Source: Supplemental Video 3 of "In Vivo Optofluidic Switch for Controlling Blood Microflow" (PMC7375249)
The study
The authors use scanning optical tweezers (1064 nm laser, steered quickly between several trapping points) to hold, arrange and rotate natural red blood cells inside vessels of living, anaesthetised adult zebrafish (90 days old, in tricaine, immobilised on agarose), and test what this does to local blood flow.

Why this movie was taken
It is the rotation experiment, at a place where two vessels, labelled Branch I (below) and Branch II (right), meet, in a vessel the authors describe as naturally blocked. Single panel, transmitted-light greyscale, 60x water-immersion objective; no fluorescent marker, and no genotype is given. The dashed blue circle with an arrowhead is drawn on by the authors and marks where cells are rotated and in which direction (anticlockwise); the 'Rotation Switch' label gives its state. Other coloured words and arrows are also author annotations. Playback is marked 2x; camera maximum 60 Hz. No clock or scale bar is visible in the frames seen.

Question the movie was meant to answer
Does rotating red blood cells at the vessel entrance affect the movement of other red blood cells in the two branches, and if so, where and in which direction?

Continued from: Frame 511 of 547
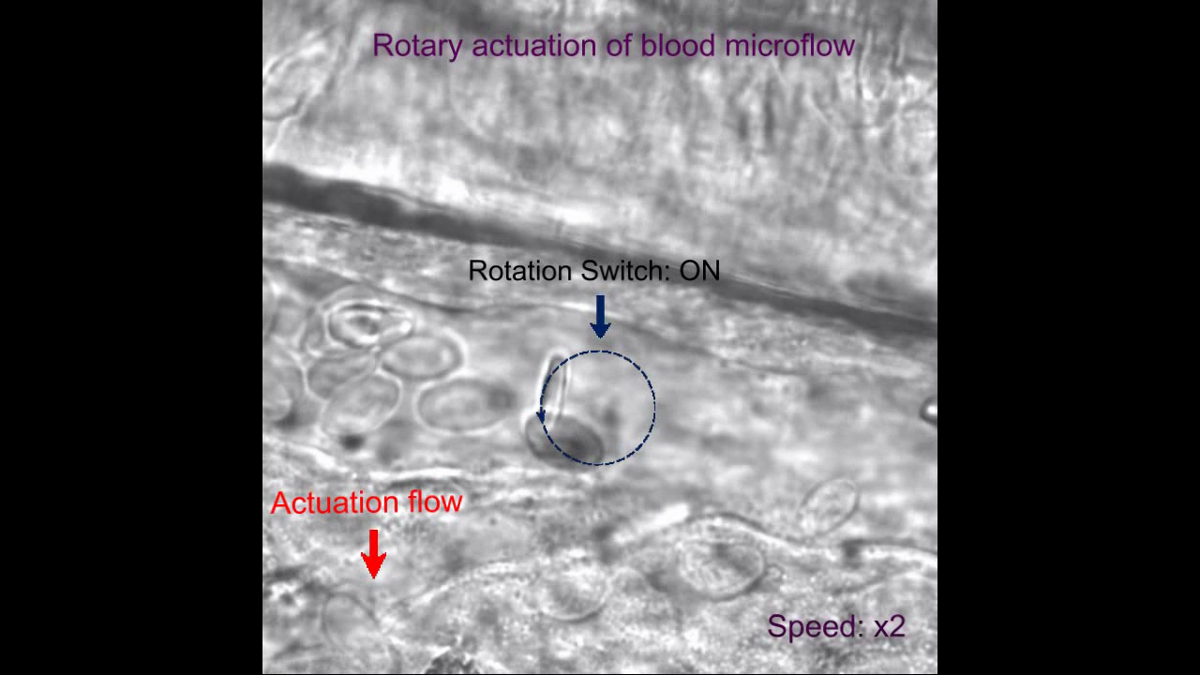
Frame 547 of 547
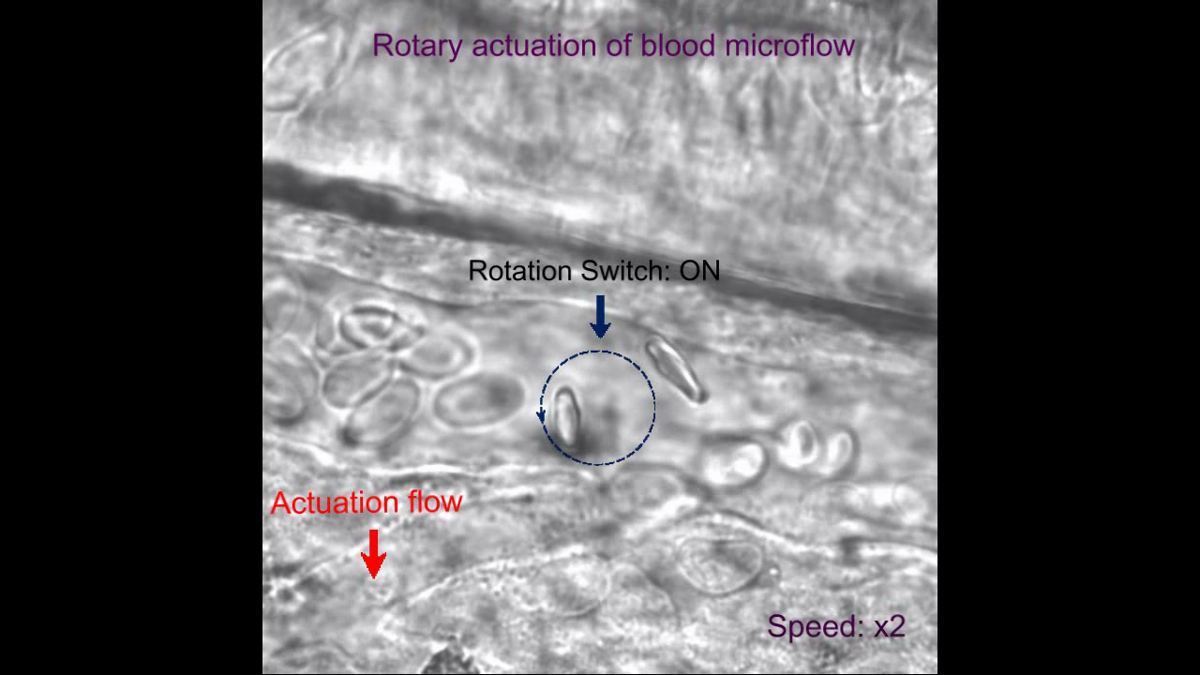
The junction resumes sending red cells from Branch I into Branch II, so the fading I described was a brief pause. Ovals move up Branch I and an edge-on cell passes its mouth, lingers, then advances quickly into Branch II with others behind. By the end several face-on and tilted cells line Branch II's lower side.

The rotor reloads meanwhile. The captured oval turns edge-on along the ring's bottom, swings upright on the Branch II side, then tilts toward the upper wall outside the ring, dragged around or escaping the trap. The other trapped rod nearly stalls. Branch I's cells move before this sweep, while the rotor is almost at a standstill, which weakens a strict link between rotor load and supply. The opposite lumen's ovals advance only by about a tenth of a cell length, in small steps.

Overall, driving coincides with brisker but batchy Branch I–to–Branch II transport, consistent with rotor drag boosting a residual flow. With only one OFF period, heart-driven fluctuation is not excluded.

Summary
At this junction in a living zebrafish, red cells move with viscous plasma that carries negligible inertia, so a laser-turned group of cells can drag plasma only while it is driven. The opening frame is close to rest. By frame 31 the laser had turned captured cells edge-on and was driving them unevenly anticlockwise, and by frames 40-49 a first cell advanced along Branch I toward the junction. Cells then passed from Branch I into Branch II in batches through frame 297, with a lull near frames 185-230. The opposite lumen fed cells into the rotor and Branch II mainly in short surges (about 102-113, 173, 206-213, 254-258, 482-492), lying almost still for much of the rest.

After the drive went OFF (frame 297), the train slowed, yet one cell still crossed Branch I (299-308) and a brief pulse moved all cells outward near 332. Then only a slow trickle remained. The label returned to ON by frame 377, the first cell was caught near frame 393 and the rotor was rebuilt by about 422. Branch I supply resumed at frame 462, paused about 484-508 and returned by 547. Rotor drag probably boosts a weak, fluctuating residual flow, perhaps heart-driven.

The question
Partly. While cells were rotated, others moved from Branch I, past its mouth and outward into Branch II (about frames 40-185, 230-297, 462-483 and 511-547). That direction matches drag along the lower edge of an anticlockwise rotor. The best evidence is timing: Branch I cells first appeared soon after each rotor was loaded, and the longest gap in supply (about 310-460) spans the OFF period and the reloading.

Rotation is not the only driver. A cell crossed Branch I entirely after OFF, a pulse of throughflow occurred with no rotor (332), Branch I also paused during ON (185-230, 484-508), and its cells moved while the rotor was nearly stalled (511-525). With one OFF period, focus shifts, possible cuts and no reversed rotation, a coincident change in heart-driven flow is not excluded.

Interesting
1. The two inlets behave differently. Branch I delivers batches of cells in a fairly steady stream, while the opposite lumen moves in sudden steps, sometimes without Branch I (173, 254-258). Jamming at Branch I's narrow mouth, or uneven upstream supply, could cause the batches. The difference is clear; the cause is a guess. Imaging farther up both vessels with plasma tracers and a heartbeat record would separate these.

2. Some cells stay put while others pass: the edge-on cell at Branch I's mouth (from about frame 146) and the oval by Branch II's lower wall (from about 207). They may adhere to endothelium or sit in stagnant plasma, perhaps contributing to the blockage. I am fairly sure they persist, though passing cells and focus sometimes hide them. Tugging them with calibrated tweezers, with endothelium labelled, would test adhesion.

3. Several surges of the opposite lumen coincide with the rotor losing its load (173, 206-213, 254-258, 482-492). A pulse may sweep cells from the traps, or a full ring may hold back the lumen until it lets go. The coincidence is clear, but the movie does not show which comes first. Holding cells still without rotating them, then releasing them at set times, would test this.

